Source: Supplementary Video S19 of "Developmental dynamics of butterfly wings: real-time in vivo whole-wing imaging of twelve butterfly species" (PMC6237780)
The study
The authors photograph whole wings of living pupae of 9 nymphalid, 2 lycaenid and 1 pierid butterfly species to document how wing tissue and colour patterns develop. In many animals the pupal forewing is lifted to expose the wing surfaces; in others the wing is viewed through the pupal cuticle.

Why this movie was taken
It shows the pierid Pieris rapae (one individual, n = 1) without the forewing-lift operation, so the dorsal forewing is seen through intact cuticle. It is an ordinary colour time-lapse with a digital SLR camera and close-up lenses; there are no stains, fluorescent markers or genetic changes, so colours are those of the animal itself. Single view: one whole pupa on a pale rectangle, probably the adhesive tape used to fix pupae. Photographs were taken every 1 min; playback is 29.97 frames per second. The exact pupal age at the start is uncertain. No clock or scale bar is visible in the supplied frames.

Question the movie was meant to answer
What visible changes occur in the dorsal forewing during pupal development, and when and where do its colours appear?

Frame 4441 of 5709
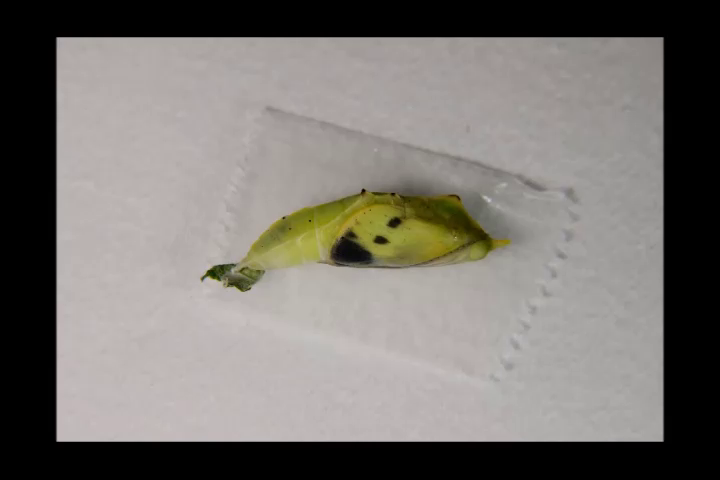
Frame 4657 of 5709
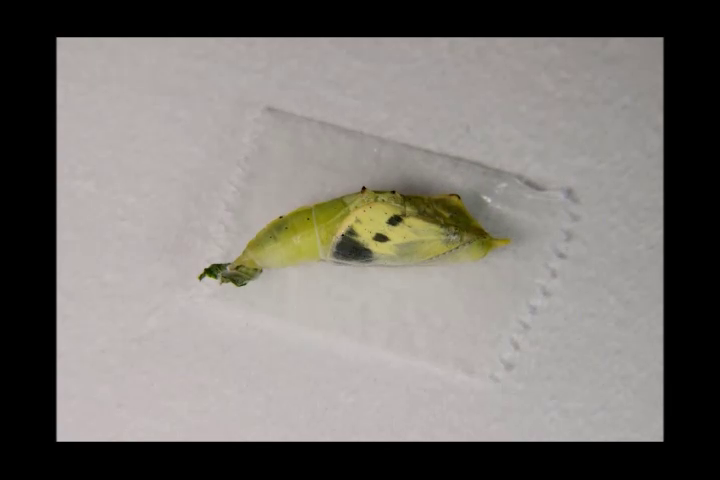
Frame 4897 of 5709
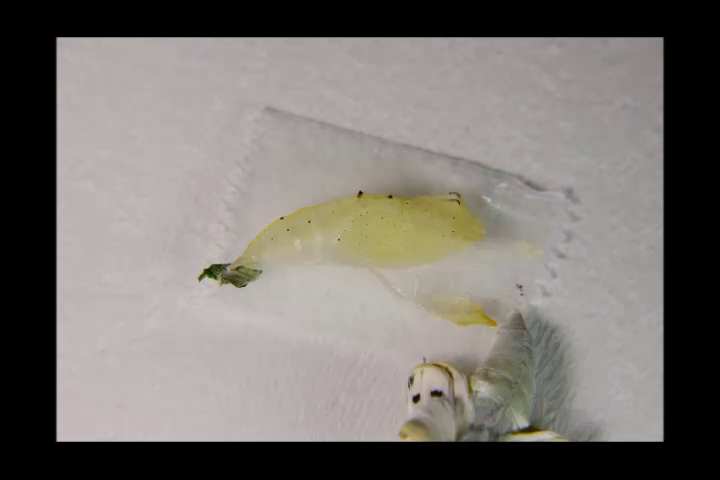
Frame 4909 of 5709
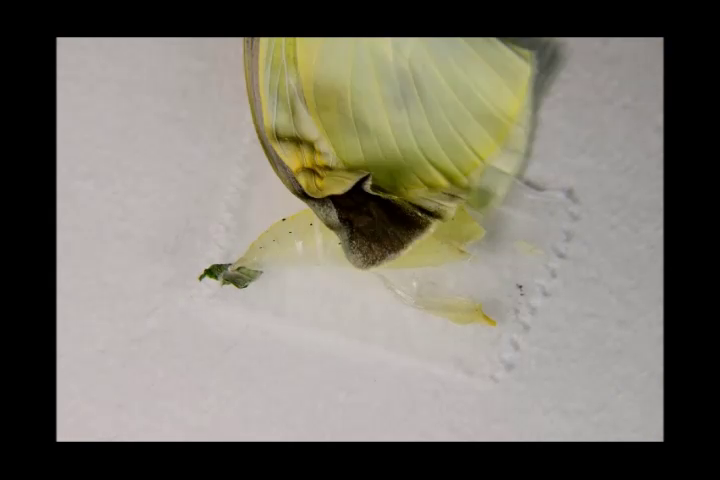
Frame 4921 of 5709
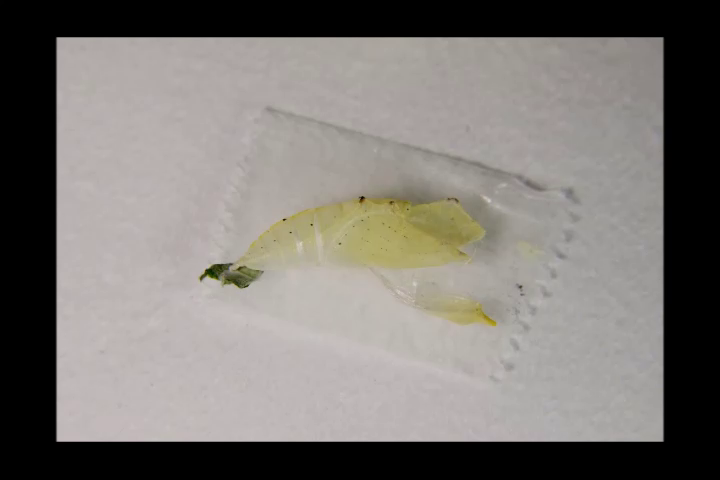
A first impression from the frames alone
The old cuticle appears to separate from the adult in steps from front to back, with the abdomen lagging the wing by hours. Seen: silvery flecks are already present at the wing base at 4561, while the wing ground is still yellow-green. By 4657 the wing is cream and the wing case frosted, but the abdomen is still evenly green, and it remains so at 4723. By 4886, just before emergence, the tail half of the abdomen is pale and its segments are clearly banded. Established: moulting fluid is withdrawn before insect eclosion, and air behind cuticle raises scattering. Inference: resorption or air entry may be compartmental, starting near the wing base and finishing at the tail, rather than one global event. Such an order could serve as a visible countdown to emergence. The notes describe both ends but not the order as a process.

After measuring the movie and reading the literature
Pupal case clears region by region before emergence
In the last four hours before a cabbage white butterfly emerges, its pupal case turns pale over the wing first and over the abdomen later, patch by patch but not simply from front to tail, probably because fluid under the old skin gives way to air.

What was not tested comes first. No gap, fluid or gas was imaged, so the cause is inferred, and the intact view of P. rapae is a single animal.

In that animal a staged paling is real. Flecks appear at the wing base by about frame 4521-4561. The wing case pales abruptly around 4651, about four hours before emergence at 1 min per frame. Its margin gains about 25-38 lightness units, and the already-black tip goes from L 2 to 18 with its pattern intact, while the background is constant. Added reflection, not pigment, is needed to lighten black scales; air replacing fluid is the simplest source.

The abdomen follows in patches. A strip behind the wing switches at 4721. Along the back the order is broadly rearward, about 4661 to 4841, but two patches nearer the wing (4711, 4721) change after more posterior ones (4681, 4691). Low on the abdomen the tail side pales at 4791-4811, x=313 at 4841 and the middle at 4861-4881. The last green area is therefore mid-abdomen, 10-30 min before emergence. A march from front to tail is not what happens. A small shift of the pupa coincides with wing whitening, so movement may take part.

Wing before abdomen holds in 2 of 2 P. rapae: in S18 the wings whiten at about 4645-4681, the first abdominal strip at 4681 and the rest mostly at 4717-4735. It fails in 2 of 5 other movies. In Z. maha the abdomen loses colour from about 4497-4545 and the wing lightens by 4561, although wing-base specks (4537) and a forward patch under the wing (4417) come earlier than some of the abdomen. In L. phlaeas abdominal change starts at about 3697-3704 and the wing at about 3725, but the abdomen keeps brightening until about 3760, after the wing has finished; only the onset is reversed. In two Danaus, judged by eye, wing and abdomen change close together. One animal per species cannot separate species from individuals.

The paper shows pale wings at the end (Fig 10b, panel 4899) and names a pre-eclosion stage, without regional drying in the passages read. The nearest paper opened, MRI of a moth, already reports liquid leaving wing and leg sheaths before emergence. Only the regional order is left as possibly new, and unread Manduca work may cover it.

Conclusion: a genuine optical sequence, most likely moulting fluid giving way to air (about 75% over the wing, 65% over the abdomen), a new case of a known process. Deciding it needs optical coherence tomography in several intact pupae.

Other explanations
1. Haemolymph or fat-body colour moving inside the animal: about 20% as main cause in the abdomen. MRI shows late fluid redistribution between thorax and abdomen. Not excluded; would not whiten finished black scales on the wing.
2. Body movement or contraction within the shell: about 10% as main cause. A shift of about 2.6 px coincides with wing whitening and spoils tail-edge points. It does not explain sharp interior patches at other times, but could accompany or trigger drying.
3. Pigment or scale maturation: about 5%. Explains slow darkening before 4621, not lightening of a black patch within about 40 frames.
4. Lighting or exposure: rejected. Background L 76-77 and regions change at different times.

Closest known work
Nearest opened: PMC8776771 (passages read; MRI of Saturnia pavonia). Same: liquid leaves wing and leg sheaths before eclosion; it also cites a J. orithya hindwing video as showing this. Differs: a moth, day-to-day images, no minute-scale order of wing and abdominal regions in the passages read. Left as new: only the order and timing of visible regions in P. rapae, and its difference from the lycaenids.
It lists Cornell & Pan 1983 (disappearance of moulting fluid in Manduca) and Reynolds & Samuels 1996 (moulting-fluid physiology); neither opened. From memory, unchecked: Manduca staging uses fluid resorption over the wings, then the abdomen, which would make even the order known in a moth.
PMC4900654 (Manduca gut MRI), abstract only: gut lining shed earlier than outer cuticle; different structure.
PMC6237780, opened: source.

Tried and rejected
Strict front-to-back order: rejected (dorsal x=336-344 out of order, lower abdomen tail side first). One global event: rejected for this pupa (wing about 4651, last abdomen about 4871). Lighting: rejected. Tail-first in S18: suggested by eye but not supported by noisy patches. Front-to-back as a shared butterfly rule: rejected by S14 and S17. Not run: 1 min sampling (every 10th frame kept), measurement of the Danaus movies, any imaging of the gap.

